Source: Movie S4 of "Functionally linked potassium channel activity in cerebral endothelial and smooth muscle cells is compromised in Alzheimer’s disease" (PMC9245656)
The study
The authors isolate pial arteries (small arteries from the brain surface) from mice, pressurize them, and test how a mouse model of Alzheimer's disease, or amyloid-β peptide added to healthy arteries, affects the pathways that control artery diameter.

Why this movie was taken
It is the treated example in the acute-peptide experiment. The artery is from a healthy 12-week-old C57Bl6/j mouse, after incubation with amyloid-β(1-40) (label AB1-40); the controls received a scrambled peptide. Upper panel: spinning-disk confocal view of the artery, loaded with Fluo-4-AM to follow calcium in smooth muscle cells (blue to white, brighter when calcium rises). Cells also differ in brightness through dye loading. Lower panel: a space-time map computed from the recording; each column is one active site, event width is spatial spread, length is duration, colour is relative calcium release. The printed clock runs from 0.00 to 31.07 s. Scale bar 15 µm.

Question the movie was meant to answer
What calcium events occur in the smooth muscle of an artery exposed to this peptide, and what are their size, duration and timing?

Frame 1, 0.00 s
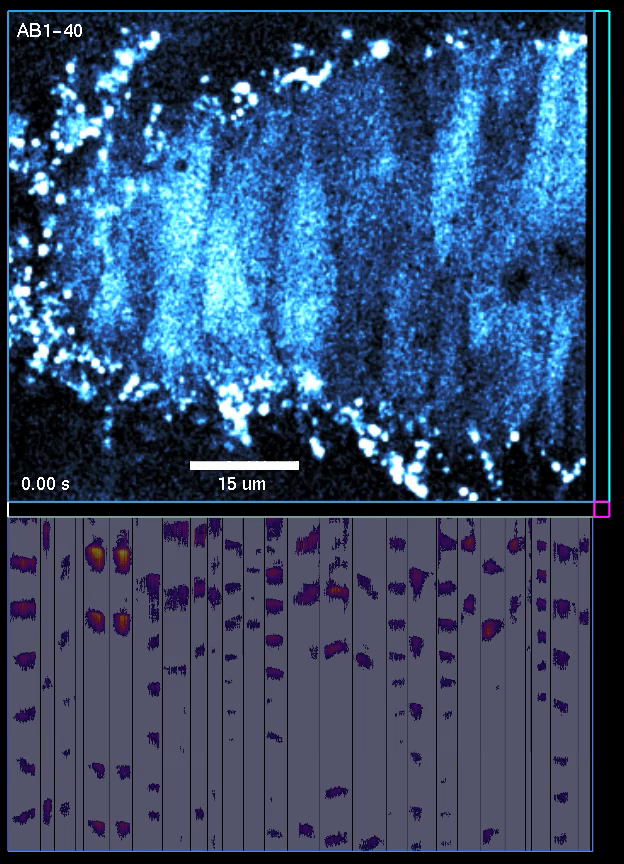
Smooth muscle cells wrap around this pial artery and set its diameter: they appear as tall, parallel bands lying side by side across the vessel's long axis. In pressurized arteries generally, depolarization opens voltage-gated calcium channels, and the calcium that enters drives contraction. Calcium released from the sarcoplasmic reticulum can do the opposite. Brief, local sparks through ryanodine receptors open nearby BK potassium channels, which hyperpolarize the membrane and favour dilation. Slower waves travel along the cell through ryanodine or IP3 receptors. The experiment asks how amyloid-β(1-40) affects this release in a healthy artery.

At this moment neighbouring cells differ strongly: a few, including a central spindle-shaped cell, are bright over 20 µm or more beside dim ones. They may be caught during a calcium rise, or simply hold more dye; one frame cannot tell. The bright puncta along the vessel edges are probably not muscle calcium events.

The map, already showing the whole recording, indicates that many sites fire repeatedly, some every 4 to 5 s. If its height spans 31 s, many events last around 1 to 2 s, and some slant as if spreading. Other work on pial arteries scores sparks as under 0.4 s and 5 µm, and waves as 0.5–2 s over more than half a cell (PMC10433456), so waves look likely. Without the scrambled control here, none of this can yet be attributed to the peptide.

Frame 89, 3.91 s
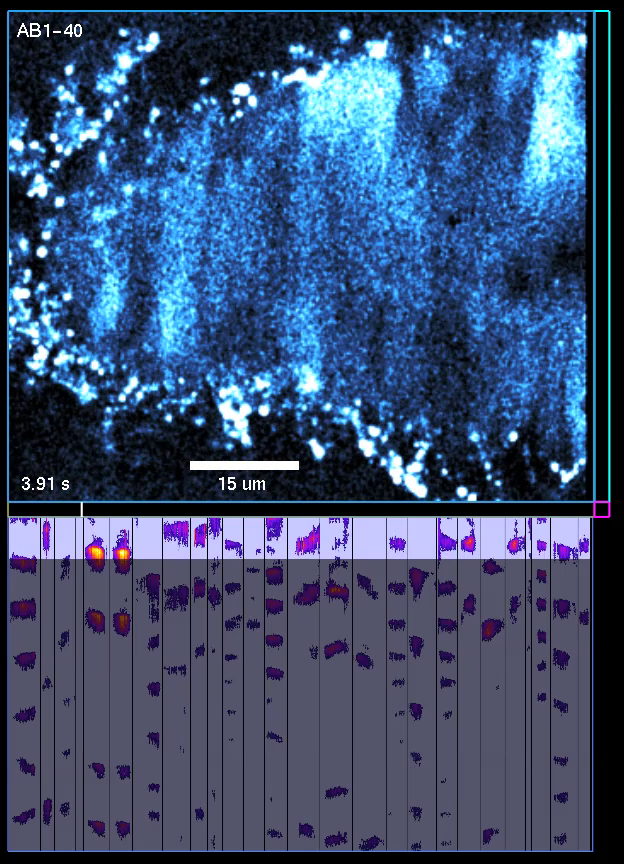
Individual smooth muscle cells are firing calcium waves out of step with one another. The central spindle-shaped cell, bright at the start, fades within about 1 s, so it was caught mid-event rather than merely dye-rich. It relights at the vessel edge by 1.78 s, and the front has run about 18 µm further inward by 2.31 s, roughly 33 µm/s, before fading from about 3 s. Regenerative release from the sarcoplasmic reticulum, each site triggering the next, would explain this directional spread, with pumps probably clearing calcium afterward. Voltage-gated entry cannot be excluded, but would more likely light the whole cell together.

The strongest event begins as a narrow strip near the opposite edge at about 2.6 s, runs toward that edge, then fills a block about 13 µm across by 3.0–3.2 s. It probably matches the map's two most intense columns. Calcium may pass sideways between two or three cells here, or one broad cell may be filling; the sharp sides show that spread soon stops. Another cell, bright at 0 s, dims and flares again by 3.91 s.

The advancing map cursor confirms its 31 s span. The wall does not visibly contract.

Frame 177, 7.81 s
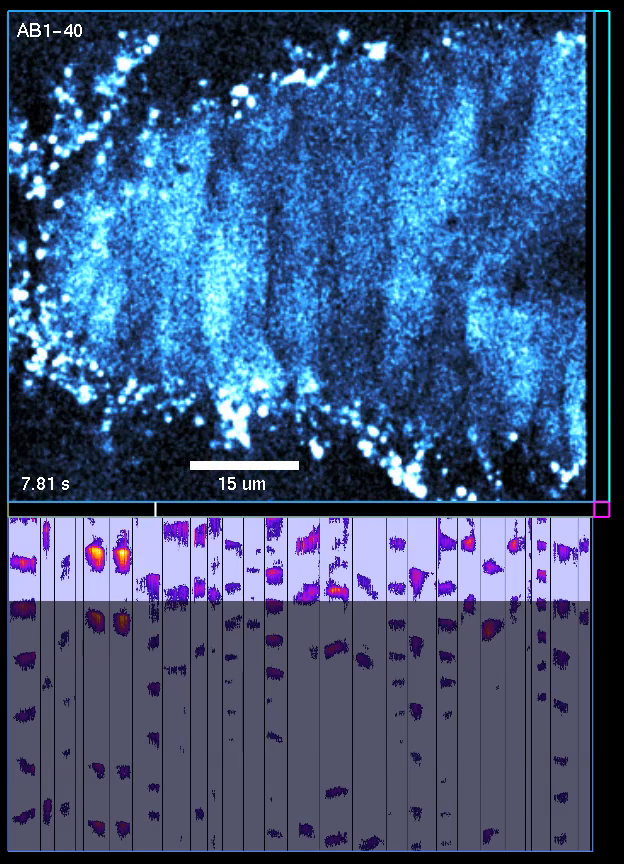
Smooth muscle cells keep firing their own calcium waves, at very different speeds. The slowest starts in a cell at the vessel edge at about 5.3 s and creeps inward, crossing roughly 35 µm by 7.7 s, near 15 µm/s. Another wave, high at one end of a cell at 6.57 s, has reached roughly 15 µm further by 7.10 s, about twice as fast. Both fit release sites triggering one another, with speed probably set by how ready each site is.

One cell brightens along much of its length by 5.15 s, is quiet at 6.57 s and is bright again at 7.81 s, so some cells recycle within about 3 s. Its stores and release channels probably recover in that gap. The central spindle brightens first in its edge-side half, fills by 6.57 s and then fades, while the cells beside it stay dim, so calcium does not visibly pass sideways there. In contrast, a rise of about 15 µm near the opposite edge stays in place and decays slowly, still raised at 7.81 s. Propagation may fail there, or the rest of that cell may lie out of focus.

The wall shows no clear contraction, as expected if the waves are uncoordinated. Ryanodine and IP3 receptors cannot be told apart here.

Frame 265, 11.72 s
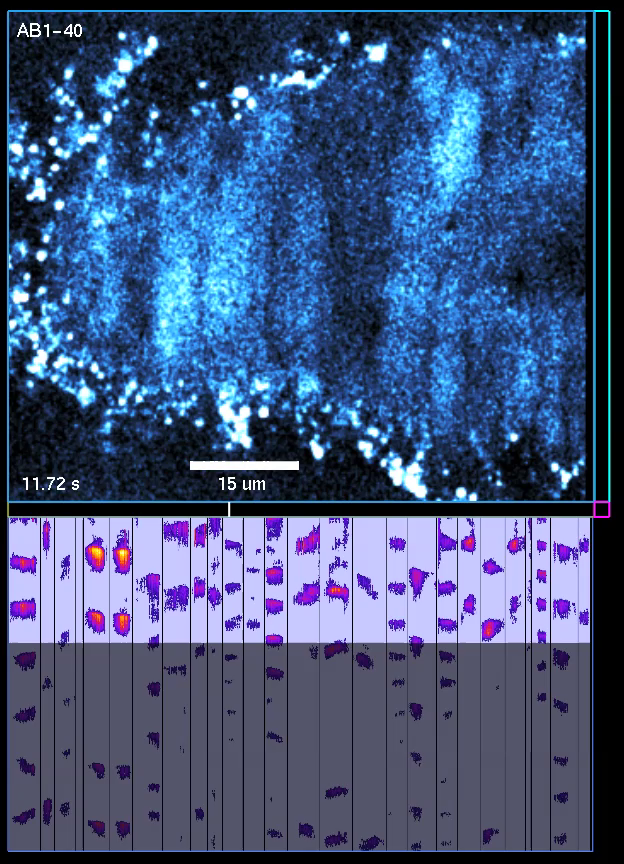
Different smooth muscle cells take turns releasing calcium, and the strongest site refires just as a slow wave reaches it. The wave that began at the other edge near 5.3 s arrives by about 8.5 s, and the wedge-shaped site flares from 8.7 s, so the arriving calcium may have triggered it, though coincidence is possible. As before, the wedge runs toward its edge and then sweeps sideways over about 12 µm in 0.3 s. Its peaks are about 6 s apart, slower than cells repeating in 3 s, so each cell seems to set its own pace.

The central spindle now starts at its inner end, the end nearest the wedge, by about 9.2 s, whereas its first wave began at the opposite end. By 9.76 s nearly 30 µm is lit, most strongly toward the vessel edge, then it fades over about 1.3 s. Its neighbour is bright by 11.01 s, and the next cell along by 11.72 s. These sequences weaken my view that nothing passes sideways: gap-junction signalling is possible, but independent firing could give the same order, as the neighbour was also active at 7.81 s.

Elsewhere, a cell brightens near the edge at 11.01 s and further inward by 11.72 s, consistent with another wave. The wall still shows no clear contraction.

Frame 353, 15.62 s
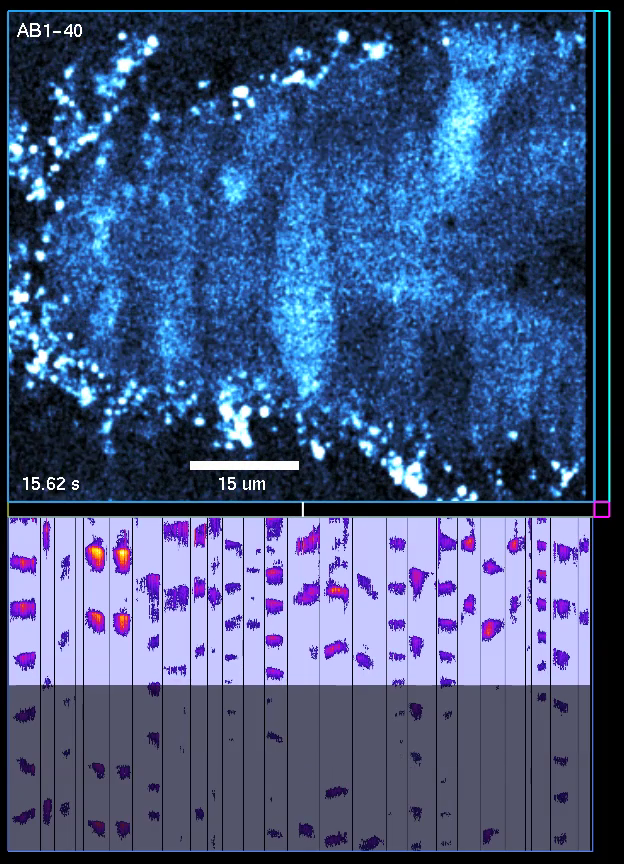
Neighbouring smooth muscle cells alternate on similar rhythms of roughly 3 s. The central spindle-shaped cell, lit at 9.76 s, brightens at its edge end at 12.43 s and is lit along nearly 30 µm by 12.96 s. It fades by 13.67 s, then peaks again near 15.4 s. The adjoining spindle that was active at 11.72 s peaks again near 14.3 s, between those two firings.

This alternation has now held for four cycles, the central cell following its neighbour by 1.1 to 1.8 s. Weak coupling through gap junctions could hold such an order, but so could two independent cells with similar periods. The next cell over, which fired strongly near 12.2 s, does not clearly follow, arguging against a fixed relay along the row.

The central cell's front covers roughly 22 µm in under 0.4 s, about 60 to 70 µm/s and twice as fast as its first wave. That fits regenerative store release from well-recovered stores, and starting at one end points to a local trigger, though voltage-gated entry could contribute. The wall still shows no clear contraction.

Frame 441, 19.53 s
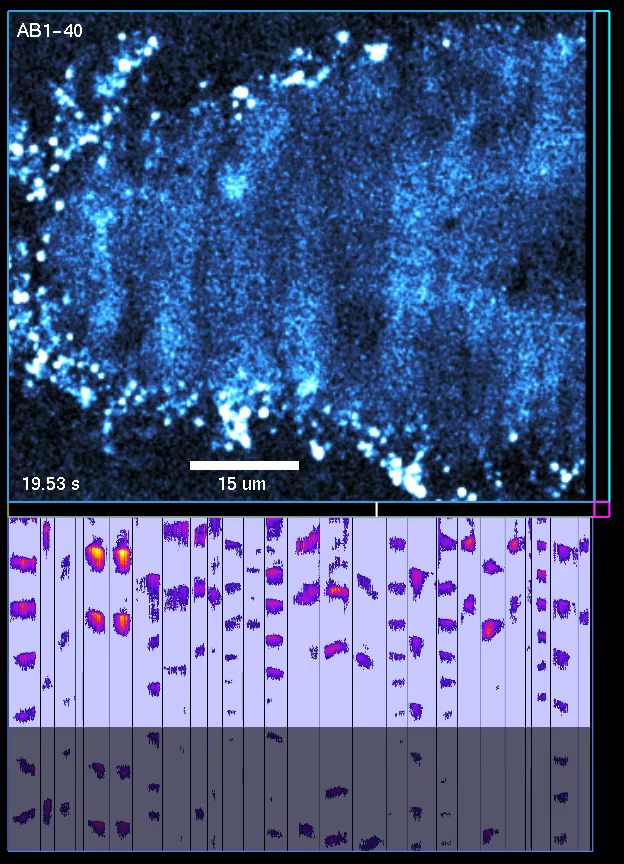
Single smooth muscle cells keep cycling calcium, and local release does not always become a wave. The central spindle fades by 16.33 s. Near 17.3 s its edge end alone brightens weakly and does not spread; at about 17.9 s the inner two-thirds light almost together, about 2.9 s after the previous firing by their peaks. Calcium has fallen again by 19.0 s, and a small rise persists at the edge end at 19.53 s. The edge end can therefore release calcium without recruiting the cell, perhaps because too few neighbouring sites have recovered.

Between those firings, the neighbouring cell starts a wave at the same vessel edge at 16.33 s. Its front advances roughly 10 µm in 0.53 s, about 20 µm/s, and it weakens inward, as if release is only just self-sustaining. The central cell again follows it, by 1.3 s, so weak coupling remains possible.

Near the opposite edge, one cell's calcium shifts inward as it fades; another lights from the edge at about 17.6 s and is brightest from 18.28 to 18.82 s. The strongest site stays silent, and newly reached events look weaker. The central cell's resting signal is steady, so bleaching alone explains this poorly; weaker release or a changed focal plane are likelier. The wall shows no clear contraction.

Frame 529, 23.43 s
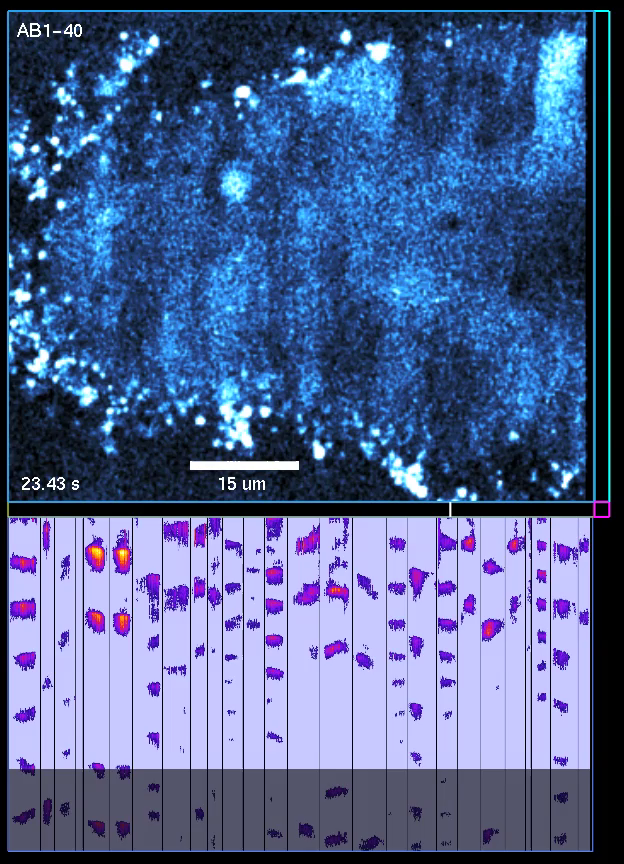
Smooth muscle cells reverse the direction of their calcium waves. The central spindle lights at its inner end by about 20.5 s and the front reaches the vessel edge by 21.2 s, about 30 µm/s; by 22.19 s only a weak signal remains at the edge end. Its wave at 12.43 s ran the other way, so any sufficiently recovered release site could start the next. Its neighbour's wave has just climbed inward, lighting its inner half at about 20.2 s, shortly before the spindle's inner end rises. A sideways hand-off is therefore possible, though similar rhythms could produce it by chance. The neighbour is bright again by 23.43 s, keeping its roughly 3 s cycle.

Near the opposite edge, one cell flares at 20.24 s and fades within about 1.2 s. In another, calcium rises first inward at 22.72 s and reaches the edge by 23.43 s, opposite to its wave at 17.6–18.2 s.

The strongest site refires as a wedge, about 14 s after its last peak yet weaker. Such a long rest should refill stores, so changed focus or less receptor recruitment may explain the weakness better than depletion. A small round spot has brightened gradually since about 14 s and does not spread or pulse, unlike a spark or wave. The wall shows no clear contraction.

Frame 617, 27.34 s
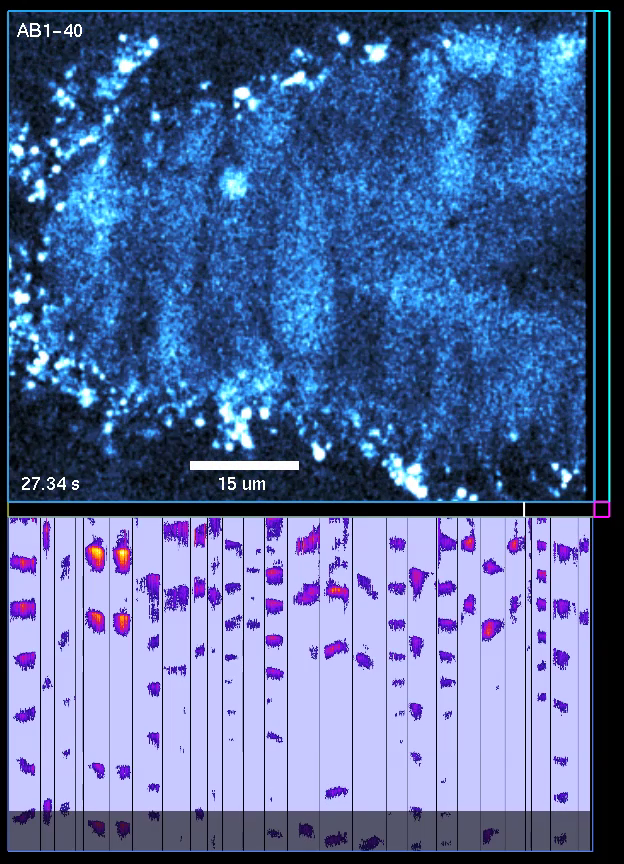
Smooth muscle cells with very different rhythms work side by side. Two cells from the central spindle, on its neighbour's side, calcium rises weakly in the edge-side half of a cell by 24.68 s, short of the vessel edge. From there it spreads both ways, and nearly 30 µm is lit by 25.6 s, before most has faded at 26.10 s. A slow start followed by faster spread fits regenerative store release, as each site primes the next, though IP3 may also sensitize the receptors. This is the cell that fired near 12.2 s; a matching map column is blank between, and only weak partial rises occurred near 18.7 and 22.6 s. Such a strong response after a long lull argues against general store depletion or bleaching as the main limit.

The central spindle instead fires from its inner end at about 23.4 s, with calcium reaching the vessel edge by 24.3 s, and does so again from 26.8 s. Both waves begin within about 0.2 to 0.6 s of its neighbour's wave reaching the same level, again allowing a sideways hand-off.

Near the opposite edge, one cell lights along about 15 µm almost at once at 24.8 s. A small patch at the edge flares at 26.4 s, and the cell just inward of it refires at 27.2 s, rising from its inner part. The wall still shows no clear contraction.

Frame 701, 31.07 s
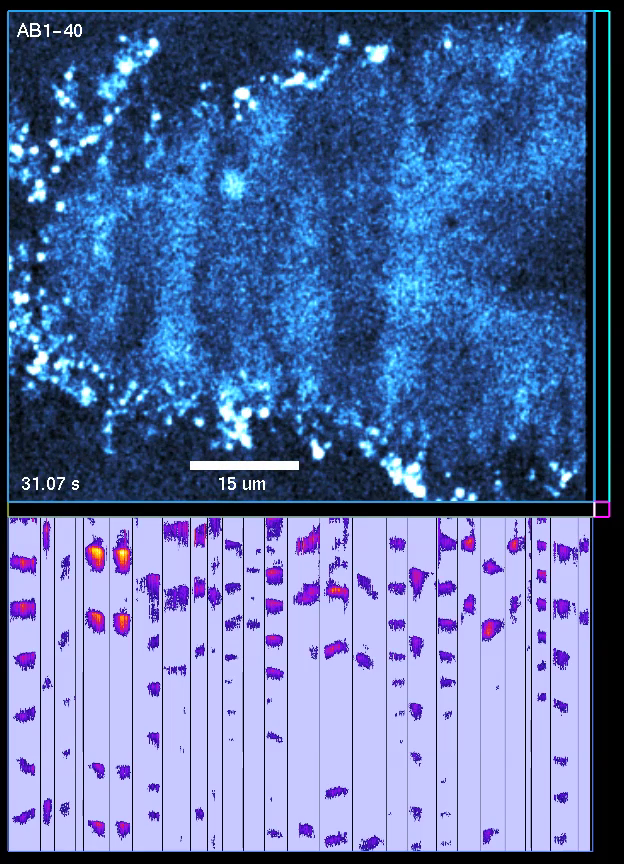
The artery ends the recording with smooth muscle cells still firing separate waves. The wedge-shaped site at the vessel edge peaks at 28.58 s and is nearly gone by about 29.7 s. That is about 5 s after its last event, close to its early 6 s rhythm, so its 14 s silence was a pause rather than lasting exhaustion.

Two cells on opposite sides of the central spindle fire almost together near 30 s. The one that fired at 25.6 s refires after roughly 4.5 s, this time starting inward and becoming brightest toward its edge by 29.82 s. On the other side, a cell lights first mid-vessel at about 29.7 s and spreads both ways, so about 35 µm is lit by 30.44–30.71 s. Start sites clearly vary. The central spindle fades by 28.58 s and relights by 30.44 s, now starting in its edge-side half and following its neighbour by 1.1 s, as in each cycle since 5 s.

The wall never clearly contracts, as expected from uncoordinated waves. Many map sites quieten later, yet the neighbouring cell kept firing weakly at 17.0, 23.5 and 26.3 s while its probable map column stayed blank, so some silence is a detection limit. Without the scrambled control, neither that nor the waves themselves can be attributed to amyloid-β. Brief sparks could also have been missed.

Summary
Smooth muscle cells encircle this pial artery and set its diameter. They can raise calcium by entry through the membrane or by release from the sarcoplasmic reticulum. Here, individual cells fired repeated calcium waves for all 31 s. Fronts moved at roughly 10–70 µm/s, some too fast to follow, and most signals lasted about 1–2 s, which fits regenerative store release, although entry could contribute. The strongest site, at the vessel edge, fired near 3.2 and 9.2 s, paused for about 14 s, then refired more weakly near 23.3 and 28.6 s. The central spindle-shaped cell kept a cycle of about 3 s, starting its waves sometimes at the vessel edge and sometimes inward. From 5 s on it followed its neighbour by 0.8–1.8 s in nine successive cycles; weak coupling or similar periods could explain that. No fixed relay ran along the row. Activity fell markedly after about 15 s. The wall drifted by up to about 1 µm but did not visibly contract.

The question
Partly answered. The smooth muscle of this peptide-treated artery mainly shows recurrent waves, largely within single cells. Signals extend about 10–40 µm along a cell, and the median map event lasts about 1.4 s. That matches the wave criteria used in other pial arteries (0.5–2 s, over half a cell), not sparks (under 0.4 s and 5 µm; PMC10433456). Active sites typically repeat every 3–6 s, some with much longer pauses. The full map shows this timing best, but its width has no calibrated scale, one event may occupy two columns, and weak firings are absent. Sparks are not clearly resolved and could be missed. The companion scrambled-control movie shows far fewer sizeable map events, roughly 16 against 96, but one artery per condition, with unknown loading and map thresholds, cannot show what amyloid-β(1-40) changed.

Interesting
1. A cell can keep firing while its map site looks silent. The central spindle's neighbour fires about every 3 s throughout, but the matching map column is blank at 17.0, 23.5 and 26.3 s, when its waves are weak. So apparent skipped beats partly reflect detection; why waves weaken is uncertain, since the resting signal stays steady and focus may have shifted. A ratiometric sensor with store-calcium imaging could separate these.

2. Calcium may pass between cells. A slow wave reaches the strongest site at about 8.5 s, just before it flares, and that site sweeps sideways over about 12 µm at every firing. The central spindle's inward starts at 20.4, 23.4 and 26.8 s come 0.2–0.6 s after its neighbour's wave reaches the same level. I am only moderately confident, as similar rhythms could coincide. Blocking gap junctions, with fast volumetric imaging, would test it.

3. A round spot about 4 µm wide brightens gradually between about 10 and 22 s, then stays bright without spreading or pulsing. Because a dark region nearby also enlarges, it may be a dye-filled structure coming into focus rather than sustained calcium entry; I cannot tell. Removing external calcium, or adding a calcium-insensitive dye and a nuclear stain, would help.

